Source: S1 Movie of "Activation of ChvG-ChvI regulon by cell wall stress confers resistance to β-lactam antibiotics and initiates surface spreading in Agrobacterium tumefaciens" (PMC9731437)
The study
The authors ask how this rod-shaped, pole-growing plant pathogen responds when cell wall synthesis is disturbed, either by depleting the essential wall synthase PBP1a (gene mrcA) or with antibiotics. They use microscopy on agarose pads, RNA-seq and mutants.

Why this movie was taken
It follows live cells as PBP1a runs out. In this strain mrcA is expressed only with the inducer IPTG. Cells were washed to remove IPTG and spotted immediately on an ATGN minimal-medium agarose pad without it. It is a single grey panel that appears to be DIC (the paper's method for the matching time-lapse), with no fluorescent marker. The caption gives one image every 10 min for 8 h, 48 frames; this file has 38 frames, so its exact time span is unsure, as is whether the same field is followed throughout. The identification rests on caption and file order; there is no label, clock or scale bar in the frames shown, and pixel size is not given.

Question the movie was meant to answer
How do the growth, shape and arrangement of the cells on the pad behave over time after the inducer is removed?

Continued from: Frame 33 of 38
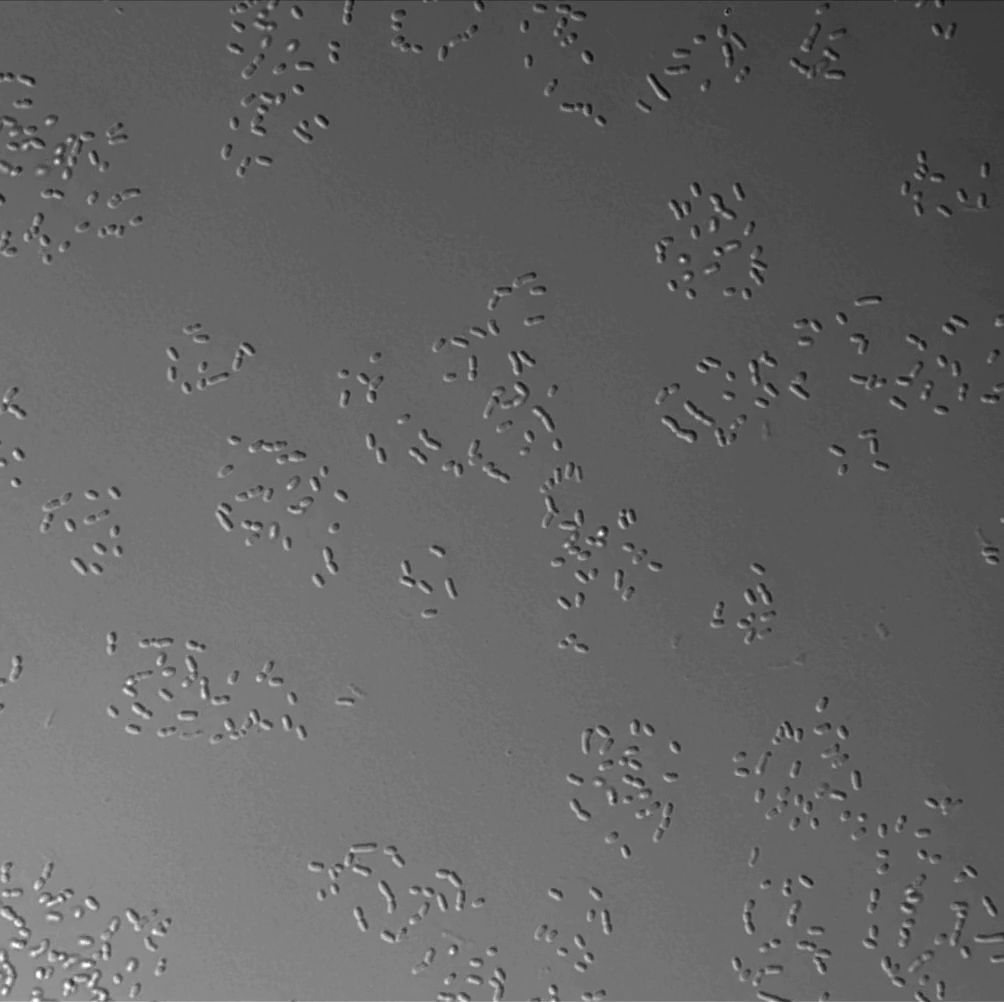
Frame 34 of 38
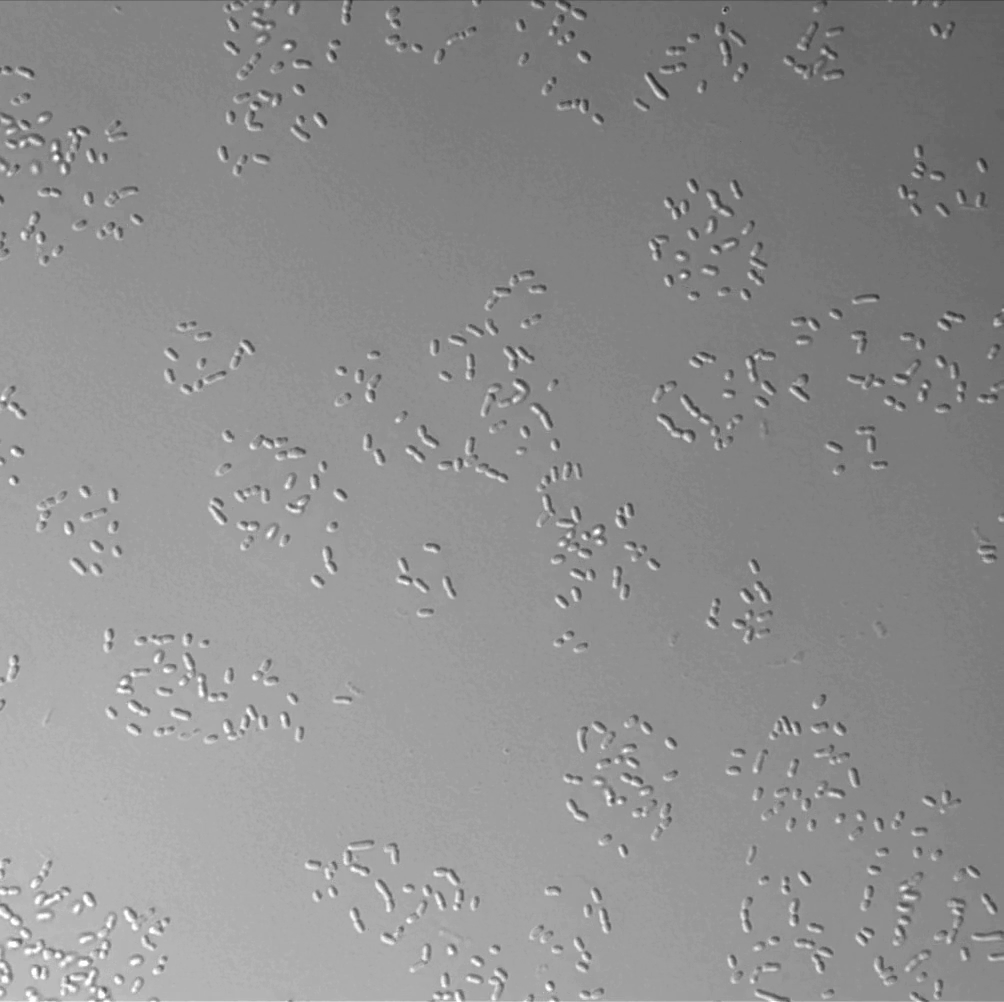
The population is still finishing septation, and over this single step the change is modest. In the merging patch at the right, one short rod becomes a clearly constricted doublet, and a rod in the small group below it develops a waist at midcell. In the lower-left part of the neighbouring patch, a joined chain loosens as its end cell separates. The three cells below the central chain also draw apart, so daughters keep losing contact soon after division.

The rounded end on the long constricted rod looks more distinctly bulbous, mainly because its neck has narrowed: the end itself is no wider than before, about a third broader than a typical cell. A septum is probably closing behind it, so this cell can still divide despite the widening. Poorly confined wall insertion as PBP1a falls could have broadened it. A passing tilt is unlikely, because the width has held for many frames. It remains exceptional: most cells keep an even width, the long isolated rod is unchanged, and no new lysis is evident.

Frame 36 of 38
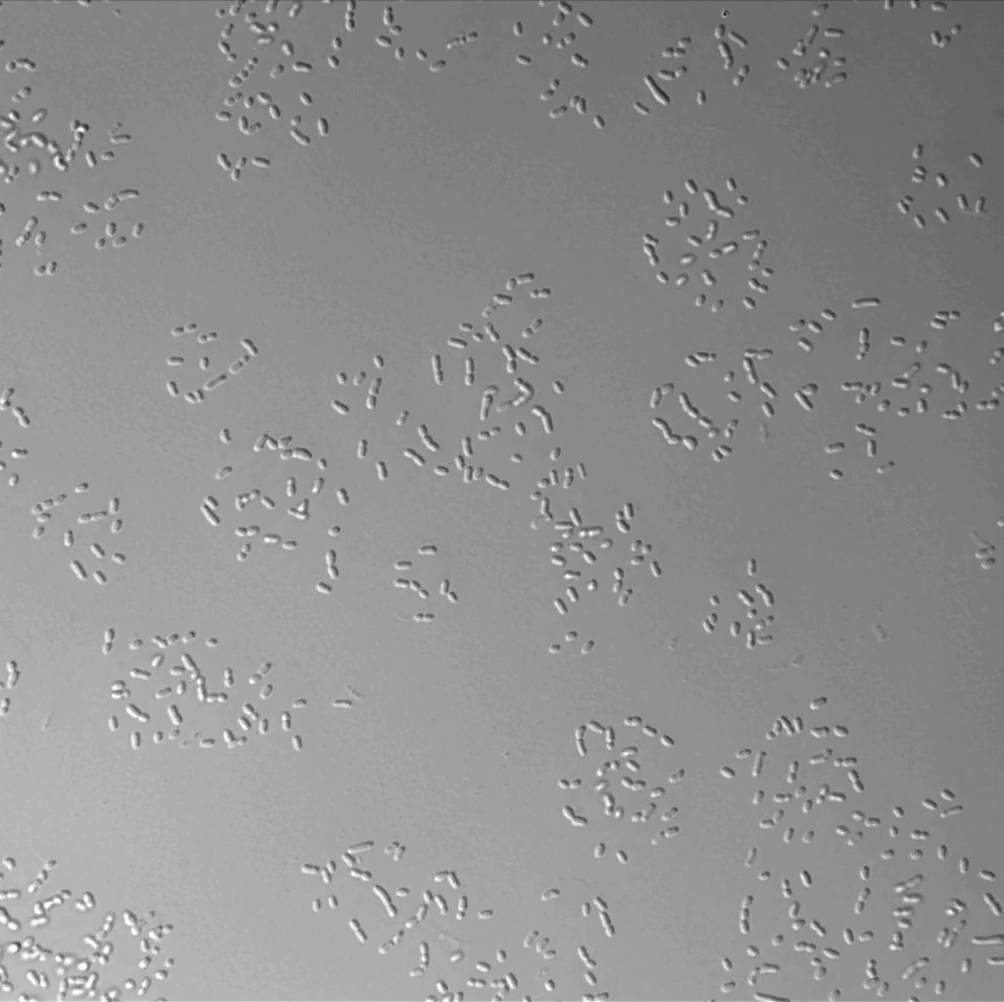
The cells are still elongating, dividing and losing contact, so the wall machinery keeps working late in the movie. The small isolated group below the central chain shows the sequence well: one rod develops a midcell waist, then hinges into a V-shaped pair, while the lowest cell becomes an end-to-end doublet. The upper member of a bent chain there also detaches and moves off, leaving its former partners joined. In the patch to the right, the broad end of the long rod draws apart from its partner as a short, round daughter, so septation is completed even in this unusually wide cell. At lower right, neighbouring lineages now spread into one loose field instead of packing where they meet.

Some cells reorient without dividing. In the patch to the left of that group, two side-by-side cells turn to lie nearly end to end, and some bright bodies in the central cluster become ordinary short cells, supporting tipping. In the central chain, two short cells seem to line up and read as one longer rod, so apparent length is not always one cell's. I see no widespread bulging or new wave of lysis, although how much PBP1a remains is unknown.

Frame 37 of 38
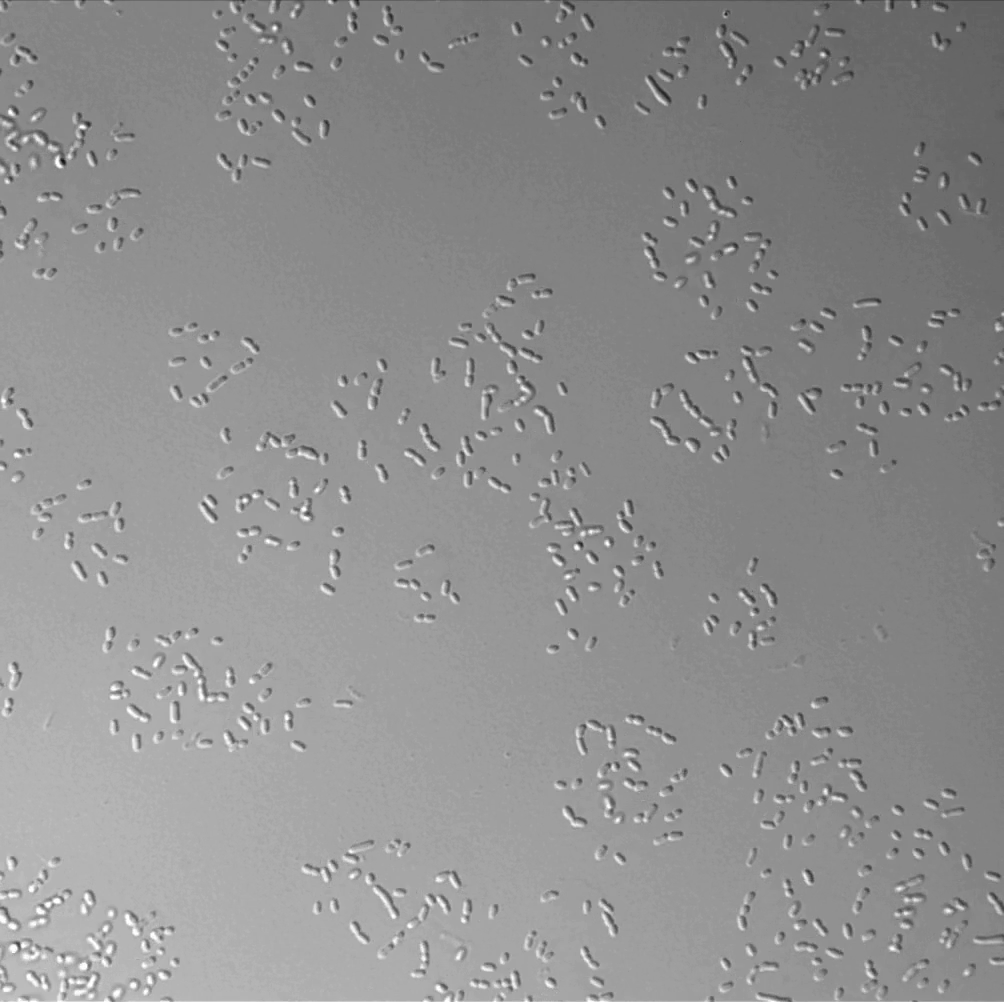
The cells are still elongating and dividing, but one has probably just lysed. In the upper-left patch, a short cell beside a constricted rod turns into a pale outline with one bright spot, while its neighbour keeps its contrast. That is what a ruptured envelope could look like, though a cell tipping or slipping out of focus could look similar. The faint smear below it is not fresh leakage: it was there well before the cell faded, probably as the ghost of an earlier death. PBP1a shortage could weaken the wall this way, but sporadic losses began early and have not become more frequent, so one death does not show that depletion has reached a lethal threshold.

Elsewhere septation still works: at the left edge of the central cluster, a straight rod hinges near its lower end, as sisters do when the junction between them loosens. In the patch to its lower left, a chain reaches a cell that had stood just beyond its tip, so growth and reorientation can close gaps as well as open them. Most cells barely move and keep an even width, with no widespread bulging.

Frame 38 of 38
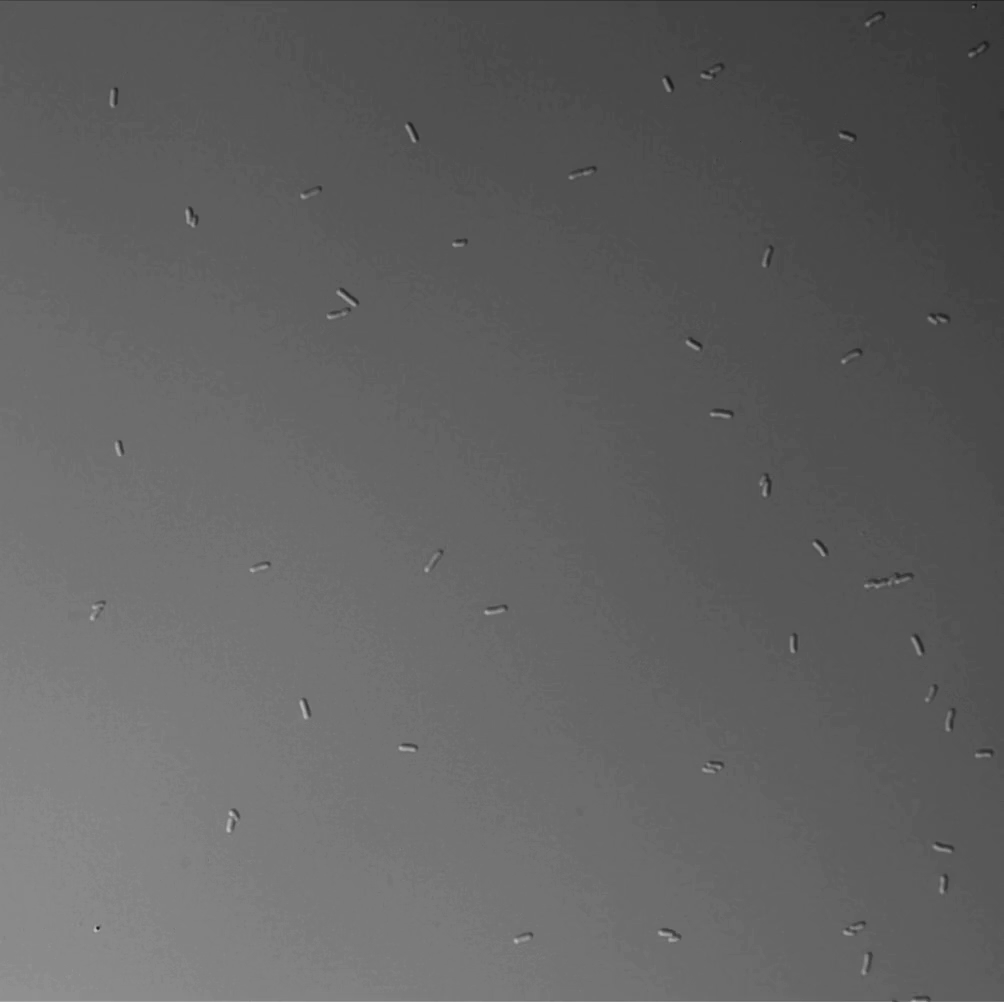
The population did not collapse in one step: this is a cut to a different field. Scattered single rods and fresh pairs replace the dispersed colonies with no ghosts or debris, and their positions match neither the late colonies nor the starting cells.

The new cells resemble a little-divided starting population, perhaps a second field or a control. If strain and magnification are the same, they make a useful comparison: they are about a quarter longer than typical late colony cells, close to the length of the cells at the start, and few are oval. Width differs much less. The shorter, rounder form of the late cells is therefore probably a real shift, consistent with polar elongation weakening while septation continues.

In the last continuous view, cell number had risen about six- to sevenfold and cell area about fivefold, or roughly two and a half doublings. Dilution alone would cut stable PBP1a only about 5- to 7-fold, and leaky expression is possible. In a microfluidic device, cells of the PBP1a depletion strain kept their growth rate for about three generations while daughters shortened, then slowed (PMC8546619). This colony, shorter but still dividing, fits that early stage, with starvation unexcluded.

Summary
*Agrobacterium* elongates mainly from one pole, then divides at midcell. PBP1a is the main synthase for polar elongation, and IPTG removal should let its pool run down. Taking the caption's 10-minute interval, the rods start mostly single or in close pairs (0 h). They divide into separating groups by about 1.7 h (frame 11), and these become open rings and quartets of short cells by 2.5 h (frame 16). By about 4.8 h (frame 30), neighbouring patches begin to merge without packing. Growth and septation continue to about 6 h (frame 37) without population-wide collapse or bulging. Clear abrupt losses of single rods fall in the first 16 frames. Frame 38 is a different field.

Cell number rises about six- to sevenfold and cell area about fivefold, roughly two and a half doublings. Dilution alone would cut stable PBP1a only about 5- to 7-fold.

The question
Largely answered as description. Cells keep growing and dividing for several hours after IPTG removal. They become about a quarter shorter and often oval at nearly constant width. Most of the shortening comes by frame 16, because division outpaces growth in frames 6–16, and it then persists, so newborns or tilting alone do not explain it. In a microfluidic device, cells of the PBP1a depletion strain likewise shortened while keeping their growth rate for about three generations, then slowed (PMC8546619). The clearest response is arrangement: daughters separate and spread into loose patches instead of packing (frames 11, 16, 30, 34), staying near their lineages, so sustained swimming is unlikely.

The companion movie gives a contrast. Three ΔchvI cells under PBP1a depletion lengthen by at most about a quarter in two hours, then stop, and none divides. That suggests continued growth here needs the ChvI stress regulator, though three cells are few. Without a matched IPTG-replete time course or PBP1a measurements, the movie cannot show that depletion causes the shortening or spacing, or when it begins to act.

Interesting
1. Cells separate without visible contact, and rings later fill in (frames 16–34). A hydrated polysaccharide, perhaps succinoglycan, could space them. Mutants lacking ExoR, the inhibitor of ChvG/ChvI, overproduce succinoglycan, move less and attach poorly (PMC4018554), which fits, but the mechanism here is a guess. Test with and without IPTG, in exopolysaccharide-deficient and flagella-deficient depletion strains, with a polysaccharide stain.

2. Isolated rods fail to divide in two ways (frames 1–37). The rod above the merging right-hand patches lengthens by about a third, fastest early, yet never divides; a bent rod among the lower-right patches neither grows nor divides. The first may be blocked in septation, the second dormant or dead but intact. I am confident of the lengths, not the causes. Test with tagged PBP1a and FtsZ, a viability dye and IPTG re-addition.

3. One rod right of the central chain develops an end about a third wider than normal by frame 26, and this end pinches off as a round daughter by frame 36. Poorly confined wall insertion could cause it; I am confident of the widening, but it is one cell. Test with fluorescent D-amino acid dipeptides during depletion, scoring where wall is added in wide cells.

